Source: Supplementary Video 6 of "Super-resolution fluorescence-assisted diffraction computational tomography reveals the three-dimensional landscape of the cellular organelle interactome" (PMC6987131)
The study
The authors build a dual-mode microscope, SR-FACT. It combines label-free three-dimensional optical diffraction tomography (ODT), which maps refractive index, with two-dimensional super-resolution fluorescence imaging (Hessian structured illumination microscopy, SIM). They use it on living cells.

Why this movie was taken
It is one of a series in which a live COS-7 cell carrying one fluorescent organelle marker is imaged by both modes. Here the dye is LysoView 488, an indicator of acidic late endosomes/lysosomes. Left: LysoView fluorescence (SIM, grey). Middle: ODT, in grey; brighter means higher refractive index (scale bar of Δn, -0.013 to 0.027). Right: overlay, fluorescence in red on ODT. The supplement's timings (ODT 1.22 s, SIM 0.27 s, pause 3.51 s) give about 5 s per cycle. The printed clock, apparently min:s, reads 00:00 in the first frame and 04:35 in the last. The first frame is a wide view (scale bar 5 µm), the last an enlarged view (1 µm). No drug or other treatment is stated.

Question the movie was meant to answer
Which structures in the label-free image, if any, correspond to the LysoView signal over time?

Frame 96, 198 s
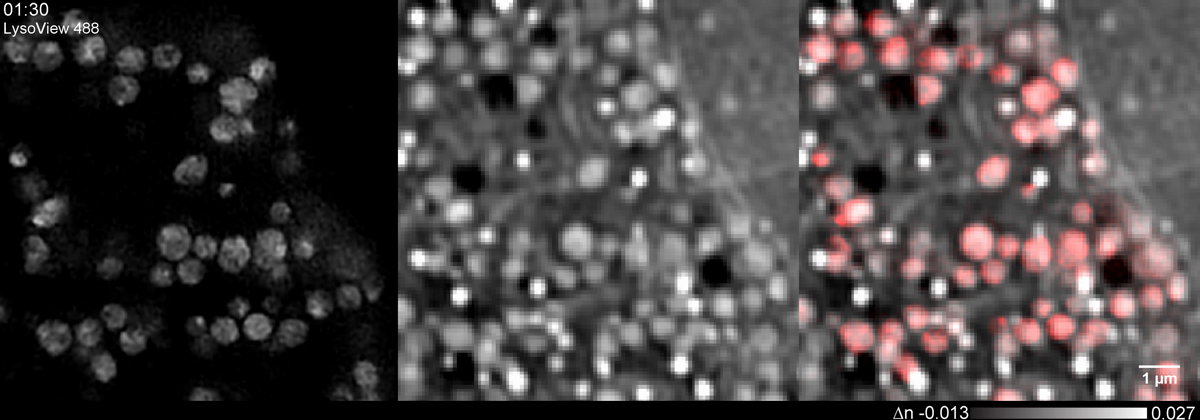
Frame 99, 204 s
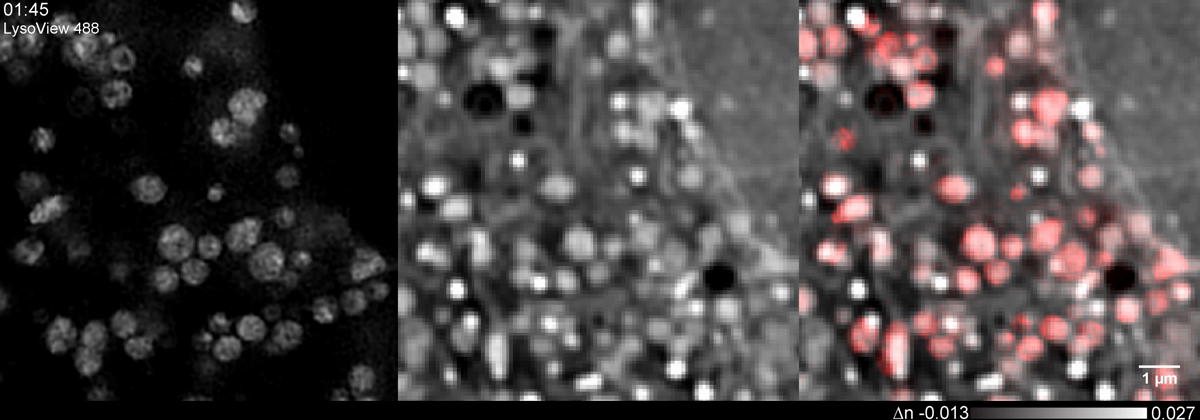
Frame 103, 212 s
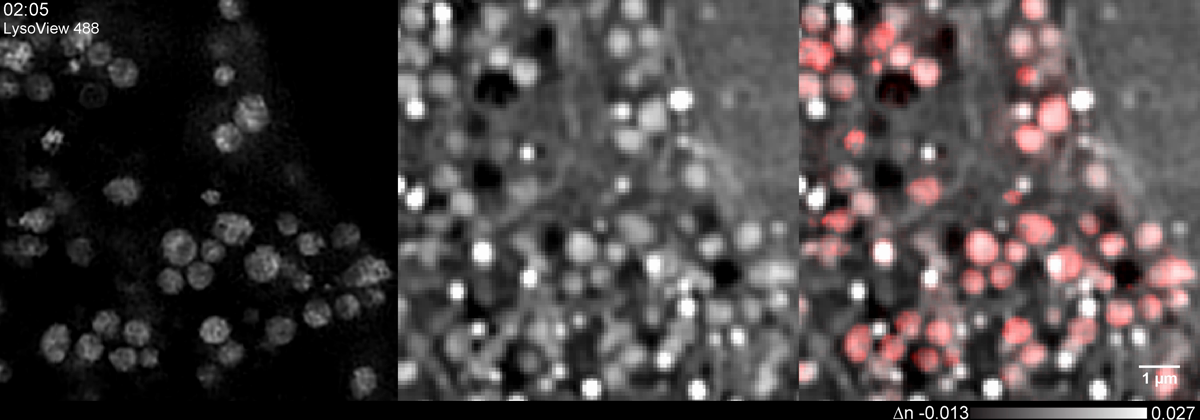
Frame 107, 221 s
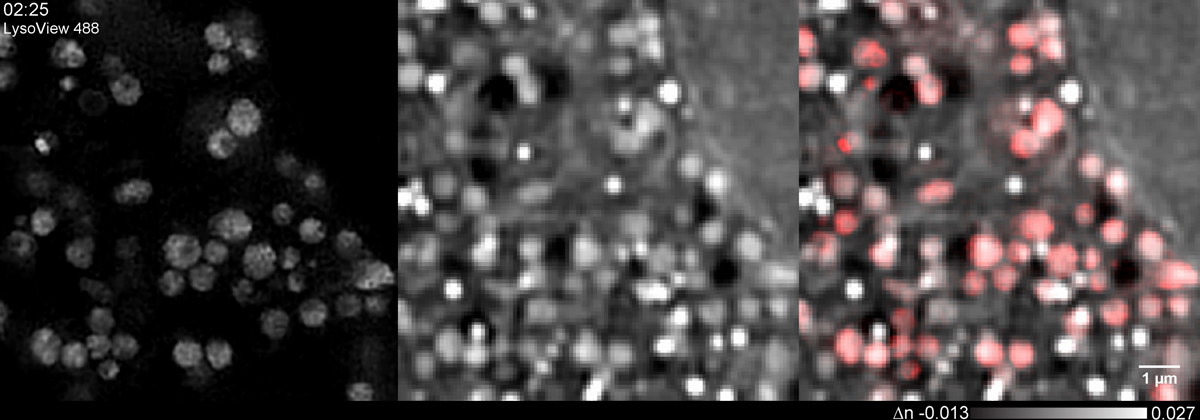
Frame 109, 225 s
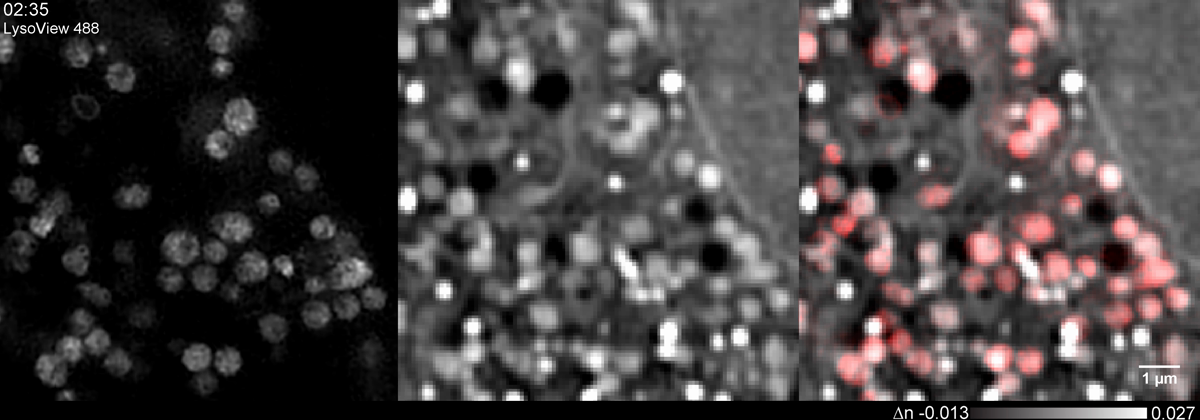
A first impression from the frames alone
A faint, off-centre LysoView ring travels with one low-index vacuole. Seen: a thin ring, dimmer than filled lysosomes and narrower than the dark lumen, recurs with the same vacuole for minutes, shifts relative to it and briefly vanishes at 02:10-02:20. Other vacuoles in the enlarged view lack a comparable clear ring. Inference: it could be a membrane-associated pool in a weakly acidic endosome, a smaller compartment enclosed in or docked on the vacuole, or a cap sectioned at another depth. None is the usual filled lysosome, and the ring precedes the possible fusion at this site.

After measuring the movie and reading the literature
A dim acid-dye ring inside one watery vacuole
In one living cell, one dark, watery vacuole of a kind reported to be unlabelled by acid dyes carries a faint, off-centre ring of acid dye about half its width, which moves with it on and off for nearly three minutes; whether the ring lies inside, on or above the vacuole cannot be told from this movie.

COS-7 cells contain 'dark-vacuole bodies', vacuoles of lower refractive index than the cytosol. The source paper says acid dyes do not label them, citing a still of this movie. The first reader saw a faint LysoView ring travelling with one.

The ring is there, in one vacuole of one cell. With the panels registered, a fit anchored on the vacuole finds it in 30 of 36 frames (one a misfit), against 2 of 20 and 2 of 21 for two other vacuoles. It is about 0.5 µm across, in a hole 0.98 µm wide; its centre lies 0.21 µm off the hole's centre, mostly to one side, and it fits inside the hole in 25 of 29 frames. It moves with the vacuole (r = 0.69 and 0.78). It fades at frames 95-98 and 104-106 and is gone by 128, while the dark vacuole stays for about 20 s; then a LysoView-filled body occupies the site. It is the clearest case, but not wholly unique: another vacuole shows a fainter ring-like signal and a third holds dim moving dots.

Where the dye sits is untested. There is no z-stack and no raw data, and the one available test failed: label-free material in the lumen does not follow the ring (shuffle p = 0.50), and an apparently perfect 28 of 28 association was a constant bias. A ring on the vacuole's own membrane should follow the dark edge, as protein markers do in Figures 6 and S17b; this one is smaller and off-centre. I therefore lean, at only 40%, to a smaller compartment inside or pressed into the vacuole. A membrane cap at another depth (25%), a reconstruction artefact of 2D SIM (18%; such artefacts are documented) and a docked vesicle (17%) remain open.

Before the ring, similar mean signal was spread diffusely (9.0 against 9.7), but haze from the cluster may explain that. A link to fusion is not supported by a single ending.

The paper reports protein rings on these vacuoles and conversion to lysosomes in 3 of 26, but no acid-dye ring. The nearest known result is LysoTracker-positive vesicles inside fly autolysosomes; ordinary intraluminal vesicles are about ten times smaller. What remains new is one tracked exception to 'acid dyes do not label dark vacuoles', of unknown mechanism. The decisive test is 3D-SIM of LysoView with a LAMP1 or FYVE membrane marker, with raw frames inspected.

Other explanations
1. Dye on the vacuole's own membrane, sectioned as a cap at another depth, ~25%. For: moves with it; Rab7/LAMP1 on 31-35% of DBs makes some late-endosomal character plausible. Against: a cap of a sphere should be concentric; offset is steady and downward, so SIM/ODT delay jitter alone does not give it.
2. Lysosome or endosome docked above or below, ~17%. For: crowded cluster, steady offset, label-free test gives no sign of nesting. Against: hollow and dim, unlike the filled lysosomes.
3. SIM reconstruction artefact, ~18%. For: ringing and honeycomb artefacts from background are documented for 2D SIM; lysosomes look mottled; speckle and fainter ring-like patterns occur in other vacuoles. Against: persists on one vacuole for ~3 min and moves with it, while B close by scores at background.
4. Ring foretells fusion: not supported; one ending, after a ~20 s gap, equally explained by a lysosome covering the vacuole or loss of focus.

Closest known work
PMC4728360 (opened), nearest: in Drosophila fat body, amphisomes/autolysosomes contain LysoTracker-positive intraluminal Rab11/Lamp1 vesicles, 'compartmentalised acidification'. Same: acid dye confined to a part of a larger vacuole. Different: fly, autophagic, no refractive index. Left as new: one tracked example, a hollow rim, in a low-index vacuole of a mammalian cell.
PMC6987131 (opened): same cells; states acid dyes do not label DBs.
PMC4253088 (opened): HeLa intraluminal vesicles divided at about 40 nm; a 0.5 µm body would be far larger.
PMC12663579 (opened): 2D-SIM ringing and honeycomb artefacts.
PMC4973667 (opened): no match to the search terms. PMC8445322: abstract only.

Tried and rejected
A free ring finder locked onto lysosome edges; replaced by a vacuole-anchored fit.
ODT brighter on the ring side in 28 of 28 frames: rejected after refitting the centre and shuffling; it is a constant one-sided bias.
Focus loss as cause of the gaps: ring score does not follow vacuole contrast (Spearman 0.13, p = 0.43), so not shown.
'Only this vacuole': narrowed. The survey gave 9% of 169 other detections above score 6 versus 71% of 31 for A. Followed up: two sites recur (4 of 17 and 3 of 13 detections) and look like speckle; a third shows a fainter ring-like signal, a fourth moving dots.
Diffuse dye before the ring: suggestive only; A exceeds other vacuoles in those frames (p = 0.006, frames not independent), but five equal or brighter ones sit in haze and one haze-free vacuole reads 8.3.
Tracks of A after frame 131 jumped to B and were discarded.

